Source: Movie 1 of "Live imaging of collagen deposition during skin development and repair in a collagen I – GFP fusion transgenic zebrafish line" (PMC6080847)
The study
The authors make zebrafish in which basal epidermal cells produce fluorescently tagged collagen I, and use them to film collagen beneath the skin of living larvae during development and after wounding.

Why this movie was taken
It follows two skin layers together at one wound. Larvae 4 days post fertilisation, on the low-pigment Casper background, were stabbed in the flank above the cloaca with a 30 G hypodermic needle, then anaesthetised and mounted on their sides in agarose. They carry Tg(krt19:col1a2-GFP), marking epidermal-derived collagen I (green), and Tg(krt19:tdTomatoCAAX), marking basal epidermal cell membranes (red). Panels, left to right: green alone, red alone, merge. Each image is a maximum projection of a confocal stack. The film runs from about 0.5 to 17.5 h after injury; the paper gives intervals of 10–30 min for its timelapses, without the exact value here. No clock is visible in the frames supplied. Scale bar 25 µm.

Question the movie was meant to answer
What do the basal epidermal cells and the collagen I layer each do at a stab wound over the following hours, and how do their time courses compare?

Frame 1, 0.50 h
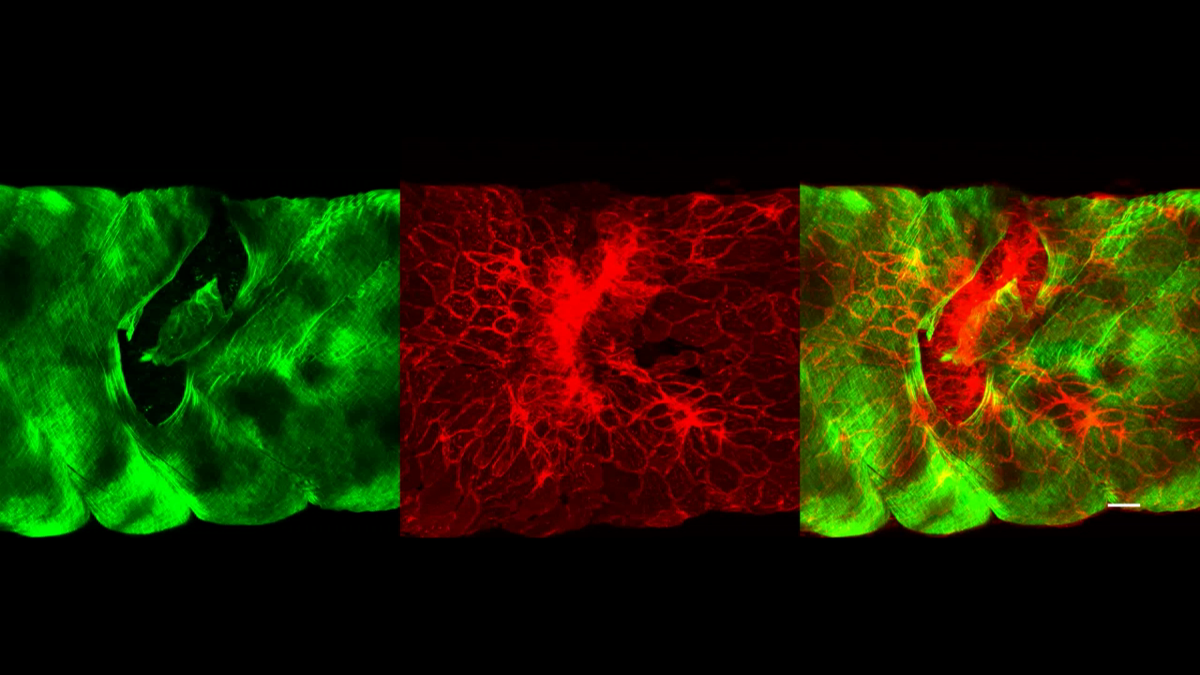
Larval zebrafish skin at this age has an outer periderm, unlabelled here, over basal epidermal cells that rest on a basement membrane and a thin, largely cell-free collagen sheet. In earlier work, these basal cells secreted the collagen I, and fibroblasts took over only later. The sheet forms a cross-ply of fibres that stiffens the flank, still visible as a fine weave in the intact skin. Stabbing breaches a migratory cell layer and a matrix that cannot crawl, so the film asks how quickly each is restored.

At half an hour the two layers are already out of step. The collagen is torn open over roughly 180 µm, with a flap projecting into the gap and fibres bundled along the margins, probably because the cut sheet has recoiled or been pulled. Basal cells, by contrast, already occupy much of that collagen-free area: tdTomato membranes are packed densely within it, and surrounding cells are stretched toward it, suggesting rapid inward movement before filming. Some of that brightness may be folded or stacked membrane summed by the projection.

Posterior to the crowded zone, a small two-lobed membrane-free gap lies on the horizontal midline, in line with a thin unlabelled seam. Just behind it the collagen has a sharp pore about 5 µm wide. In this collagen line, sensory axons reach lateral-line neuromasts through such pores (PMC12848573). The gap is therefore probably a neuromast, unlabelled by krt19 and dragged toward the wound with the epidermis, rather than incomplete closure. Nearby, cells also converge on a second focus over untorn collagen, perhaps an epidermis-only injury.

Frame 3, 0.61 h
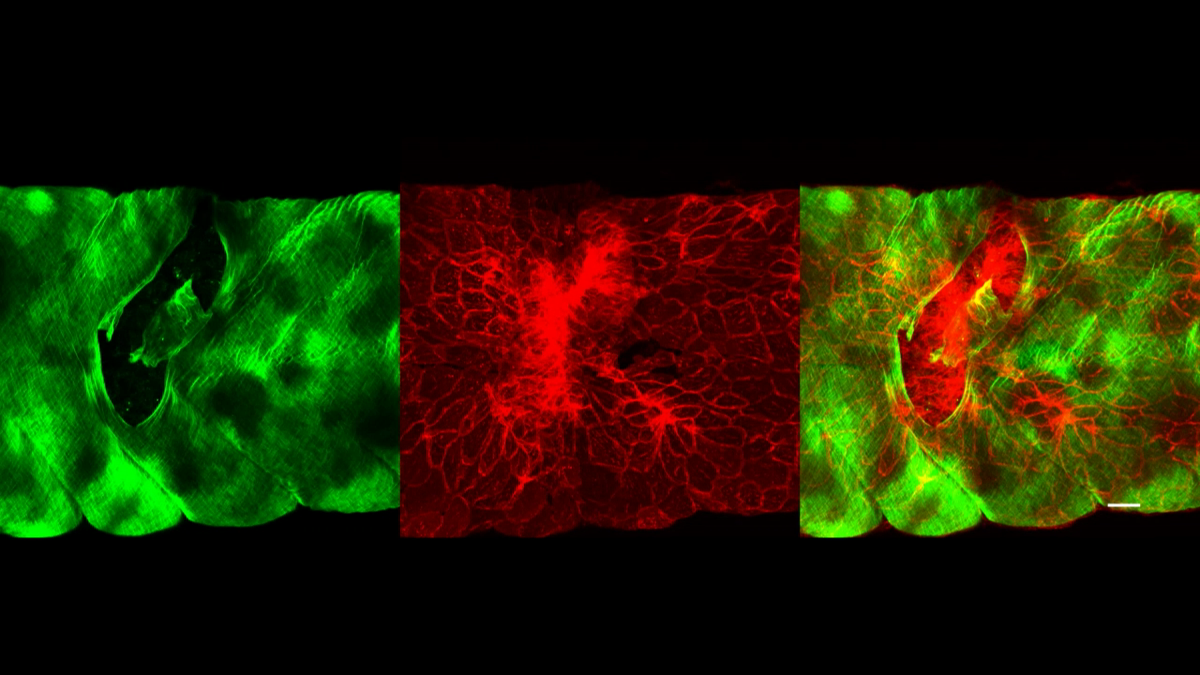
Basal epidermal cells are still being drawn toward the wound while the collagen beneath stays essentially unrepaired. By the next timepoint, the second focus of convergence has slid about 6 µm toward the tear relative to the collagen. The crowded tdTomato zone holds its place and now has a broader fringe of fine, inward-pointing membranes, most clearly toward its ventral end. These could be stretched cell borders or protrusions; the projection cannot separate them. The unlabelled gap, probably a neuromast, shrinks by about a fifth, as expected if the surrounding epidermis is being stretched around it, though partial overlap by neighbouring cells could also contribute.

Once whole-fish drift is discounted, the collagen opening barely changes: its cut corner, bundled margins and ventral tip keep their spacing. Only the loose flap shifts, its free tip drawing back several micrometres from the opposite edge as the flap becomes slightly more compact. Elastic recoil or traction from overlying basal cells could each do this. No new collagen bridges the opening, so matrix deposition is not yet detectable.

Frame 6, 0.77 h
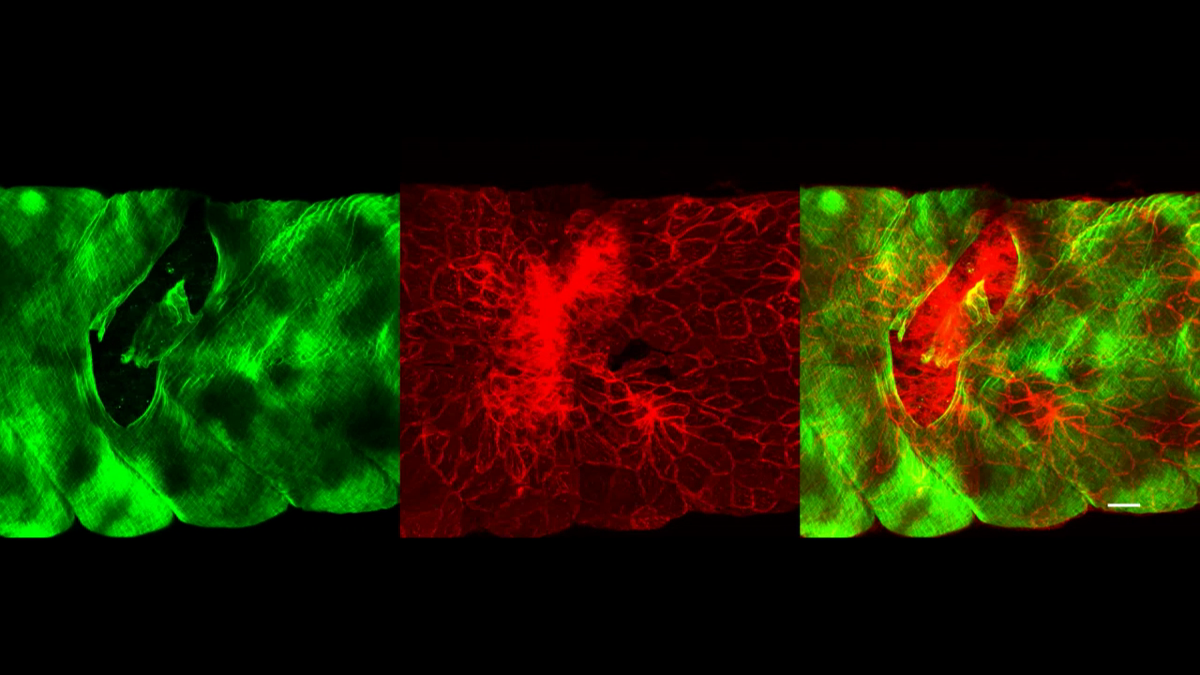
The basal epidermis keeps sliding toward the wound over about ten minutes while the collagen beneath stays passive. The second focus of convergence moves a further 4-5 µm toward the tear relative to the collagen, and cells ventral and anterior to the wound shift toward it by about as much, so tissue on several sides is still being gathered in. The sharp-edged tdTomato crowding over the tear becomes a broader, more even band whose densest part grows, fringed along both flanks and ventrally by fine membranes that grade into cells elongated toward the wound. More cells are therefore probably entering the packed zone, although cells already piled there could also be spreading within it. In larval tail-fin wounds, basal cells elongate and crawl on actin-rich protrusions within minutes of injury (PMC7721437); this membrane marker alone cannot confirm that here. The probable neuromast keeps its size.

The tear moves only with whole-fish drift: its corner, ventral tip and bundled margins keep their spacing. The flap has also stopped retracting, which argues against steady traction from the cells above it. The sparse GFP puncta inside the opening form no fibres, so no matrix repair is evident.

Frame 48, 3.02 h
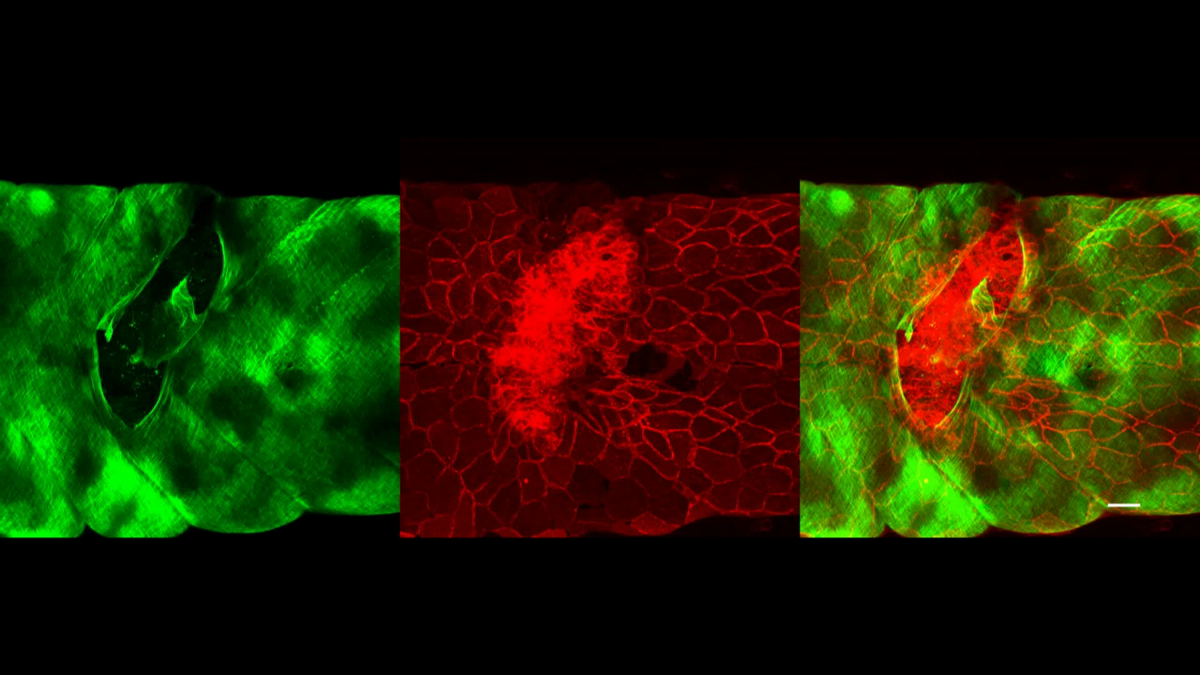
Basal epidermal cells complete their inward movement and then begin to relax, while the collagen opening stays unfilled. Until about 1.5 h the second focus keeps travelling toward the tear, some 12 µm further over the collagen, and the densest part of the crowded zone grows by about 15%. The movement then stops. After about 1.9 h the focus loosens into separate elongated cells, and by about 2.3 h many surrounding cells have lost their stretched outlines and are polygonal again, suggesting that the pull toward the wound has eased. Over the tear, the packed tdTomato zone persists and becomes more textured, with its brightest area starting to shrink by 3 h, consistent with cells beginning to spread out, though folded or stacked membrane could still contribute.

The probable neuromast records the same switch: its unlabelled area falls to about 350 µm² near 1.1 h, then doubles to about 730 µm² by 3 h. It was probably squeezed or partly overlapped while its neighbours were pulled, and released as they relaxed.

Collagen margins keep their spacing and no fibres bridge them. The flap's loose end grows fainter and GFP puncta are more evident nearby, perhaps reflecting matrix breakdown or uptake, or a change in folding or depth.

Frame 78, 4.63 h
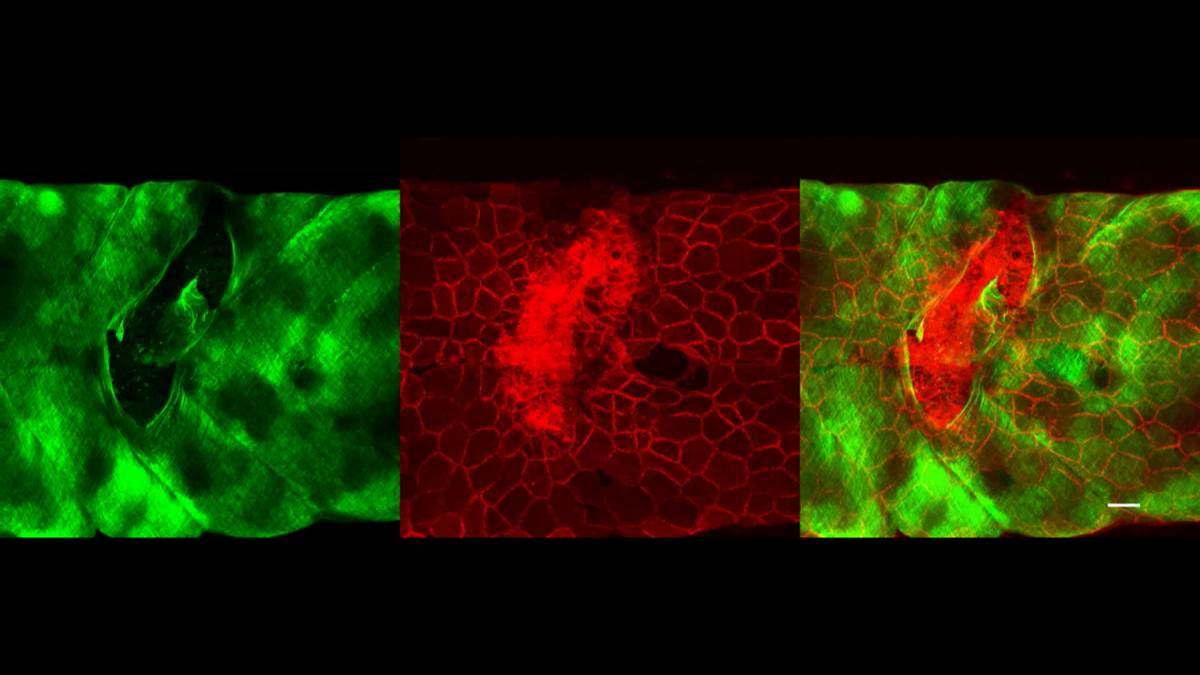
Basal epidermal cells are continuing to relax from the wound response into a settled sheet, while the collagen layer stays open. Cells posterior and ventral to the tear, including those left stretched by the second focus, gradually shorten into broader polygons with straighter borders, as expected if wound-directed traction is fading and junctional tension is evening out. The packed tdTomato zone still covers the tear, but its fringe is shorter and its posterior edge now resolves into small outlined cells. Its ventral end also becomes a coarser mesh, so crowded cells are probably unstacking and spreading from the edges inward.

The probable neuromast changes little in total area. Its anterior lobe rounds out while the posterior lobe shrinks, with a strip of labelled epidermis still stretched between them, so basal cells may partly overlap an organ that has not yet regained its shape. It still lies mostly anterior to the pore in the collagen.

The collagen margins move only with tissue drift. The flap becomes more compact, with frayed, wavy strands near its base, probably slackened or remodelled old matrix. GFP puncta are no more numerous, and no new fibres bridge the opening: epidermal recovery is still running well ahead of matrix repair.

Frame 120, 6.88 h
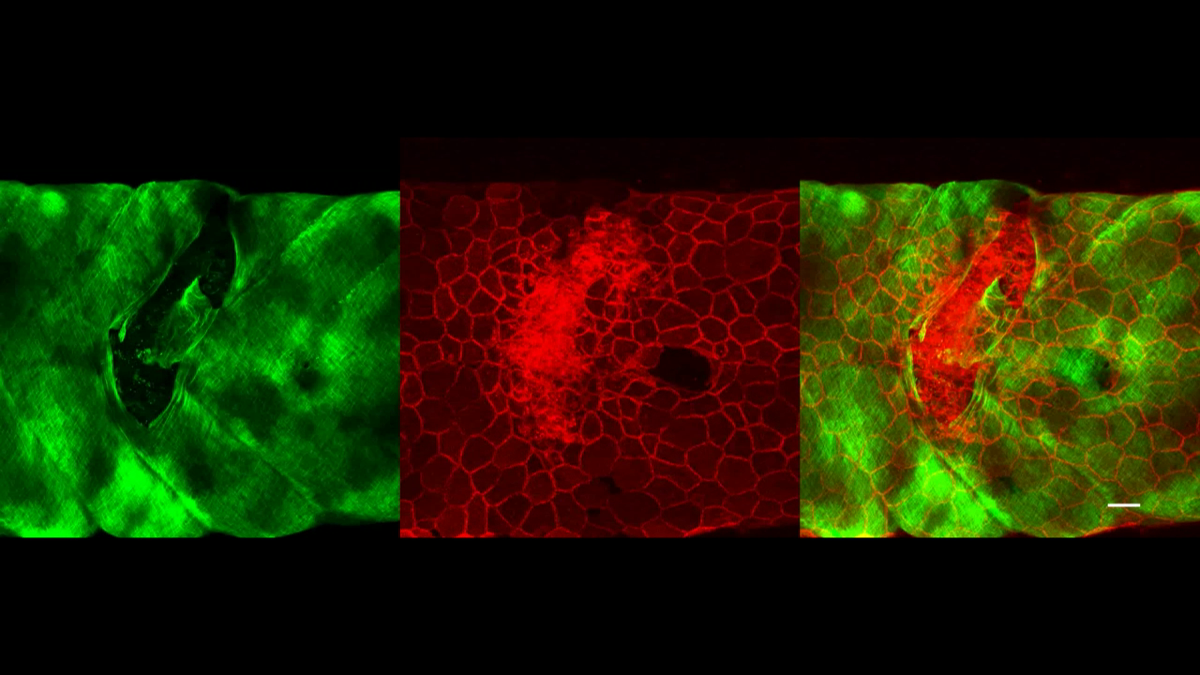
Basal epidermal cells are dispersing from the emergency pile-up into a single-layered sheet, while the collagen defect stays open. The packed tdTomato zone thins from its edges. By about 6 h its posterior flank, beside the flap, resolves into small closed polygons, and its ventral and dorsal ends loosen into a mesh. The anterior-central core remains dense. Cells are probably unstacking and enlarging as crowding eases, with neighbours shifting to make room; no divisions or extrusions can be identified. Ventral to the probable neuromast, previously elongated cells continue to round into polygons.

The strip of epidermis crossing the neuromast disappears around 5.8-6.3 h, merging its two lobes into one compact, straight-sided patch that is about 15% larger. The patch also slides back over the collagen, its anterior edge moving roughly 10 µm away from the wound, and comes to lie over the collagen pore. The epidermis is thus probably recoiling toward its original position over a matrix that has not moved.

The collagen margins keep nearly the same spacing. The flap's strands look looser, and granular GFP along its ventral edge extends toward the anterior margin, perhaps old matrix unfolding or being remodelled. No woven fibres fill the opening.

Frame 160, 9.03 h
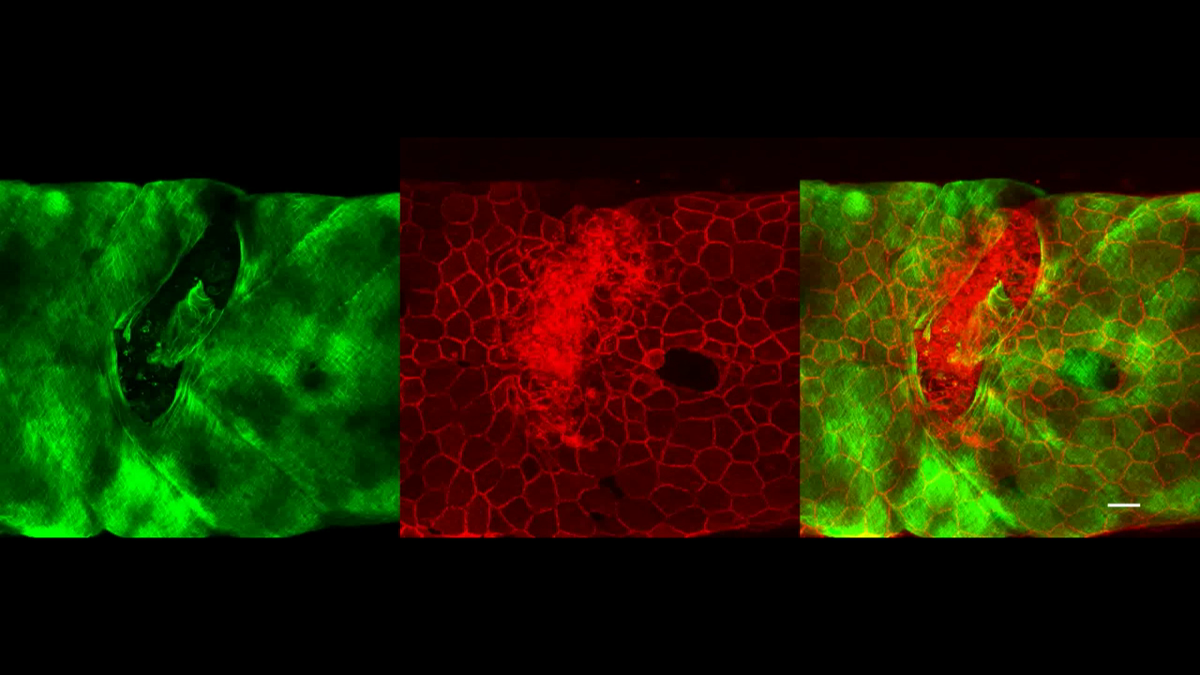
The basal epidermis is still slowly unpacking its emergency cover, but sorting along its posterior flank runs in both directions. Cells nearest the probable neuromast open into broad polygons by 8-8.3 h, as expected if crowded cells exchange neighbours and spread. Those beside the dorsal part of the core narrow into a converging cluster at about 7.5 h and remain small, compact and punctate at 9 h, so local crowding there has increased. The anterior-central core remains dense, though somewhat more fibrous and uneven. Small tdTomato puncta around it may be internalised or shed membrane.

Beside the neuromast, a brighter, wedge-shaped cell progressively contracts into a small rounded body by 9 h, and the neuromast becomes a smooth oval close to its largest area. The cell may be dying, being extruded or simply rounding; its fate is not yet visible.

The collagen margins and flap keep their spacing. The granular GFP ventral to the flap breaks into scattered puncta, some ring-like, so it was not the start of a bridge. Uptake of old collagen by cells, or collagen held in secretory compartments, could explain the rings; no woven matrix has formed.

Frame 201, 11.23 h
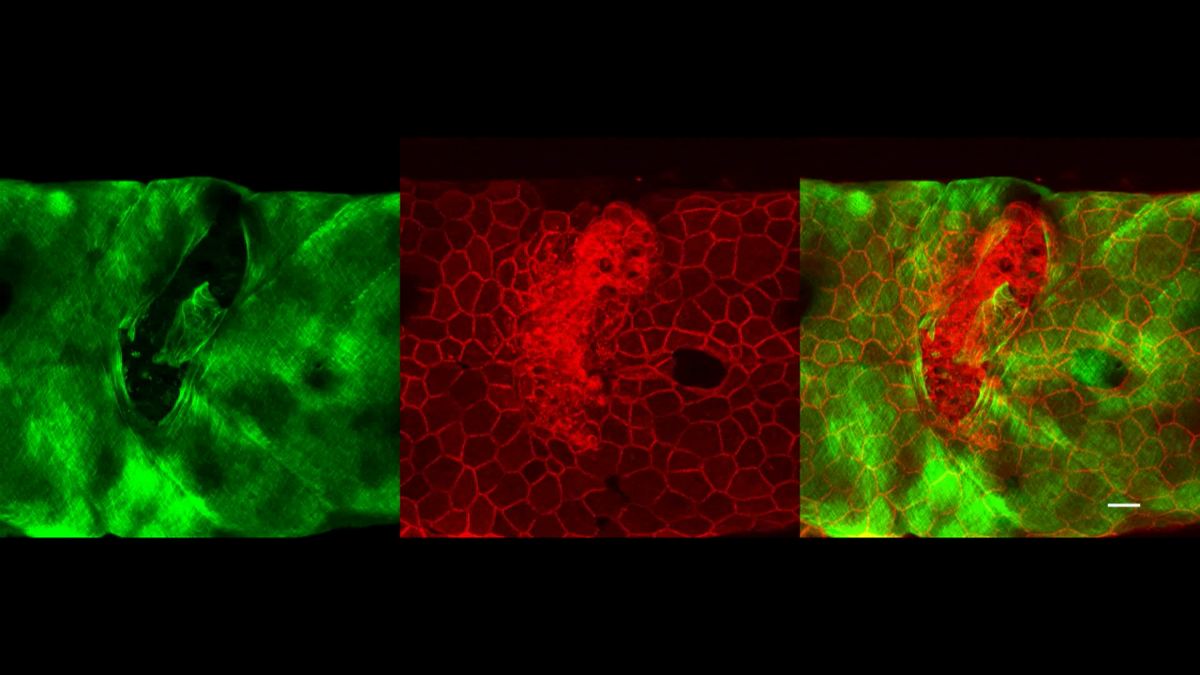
Basal epidermal cells are still reorganising their crowded cover, and it now matches the uneven collagen bed beneath it. From about 9.8 h the dorsal end rounds into a sharply bounded lobe that fills the dorsal part of the collagen opening. Several roughly 10 µm membrane-poor spaces become clear inside it, perhaps cell bodies emerging as stacked membrane thins, though vacuoles or small gaps are possible. The ventral half becomes a coarser, granular mesh.

Along the posterior flank, near the flap, an open polygonal cell at 9.4 h shrinks, and its surroundings become wrinkled and punctate by 11.2 h. Local compression or cell loss could explain this. The rounded cell beside the probable neuromast is gone by 9.4 h, consistent with extrusion or death, while narrow cells remain stretched between neuromast and core. The neuromast now sits fully over the collagen pore and begins to contract slightly.

The collagen margins hold their spacing. The flap looks more compact and sharp-edged. Faint GFP in the dorsal part of the opening, including ring-like structures, falls by more than a third, probably through uptake, clearance or movement out of the stack, while the ventral part holds steady. No woven matrix replaces it.

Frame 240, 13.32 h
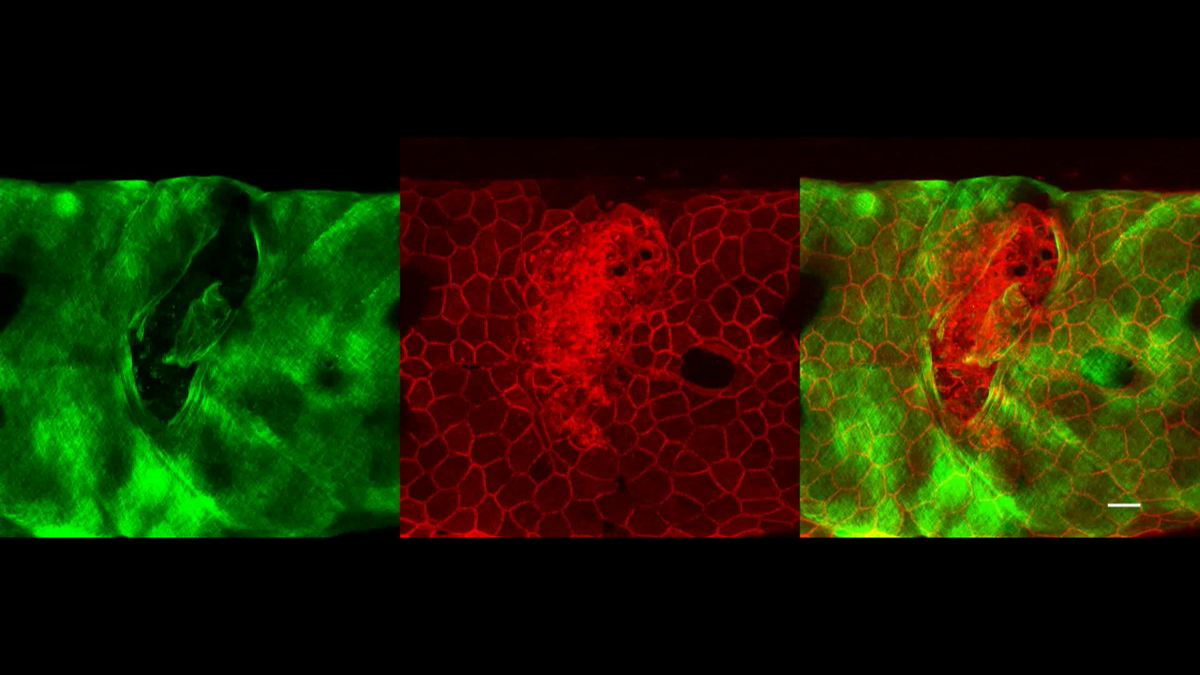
Basal epidermal cells are spreading the emergency cover more evenly across the defect, while the collagen beneath stays open. The dorsal lobe, sharply bounded at 11.2 h, loses its anterior edge from about 12.6 h and merges with the neighbouring mesh into a broader, speckled zone. Crowded membranes are probably unstacking and shifting sideways, with some perhaps internalised as puncta. Membrane-poor spaces persist in the lobe, though their number and position vary. In the ventral opening, membranes form a coarser net, and a bright tuft persists on the posterior margin.

Narrow cells once stretched between the core and the probable neuromast shorten, and broad polygons now border much of the posterior flank. The neuromast turns from a tapered to a blunt oval and keeps its area, consistent with reduced local pull along that axis. At the anterior edge of the field both reporters go dark together over a growing area, probably skin rising out of the imaged stack rather than cells being lost.

The collagen margins keep their spacing. The flap's pointed tip becomes rounder and its strands more mesh-like, probably slackening or refolding of old matrix. Fewer GFP puncta stand out, and no woven fibres span the defect.

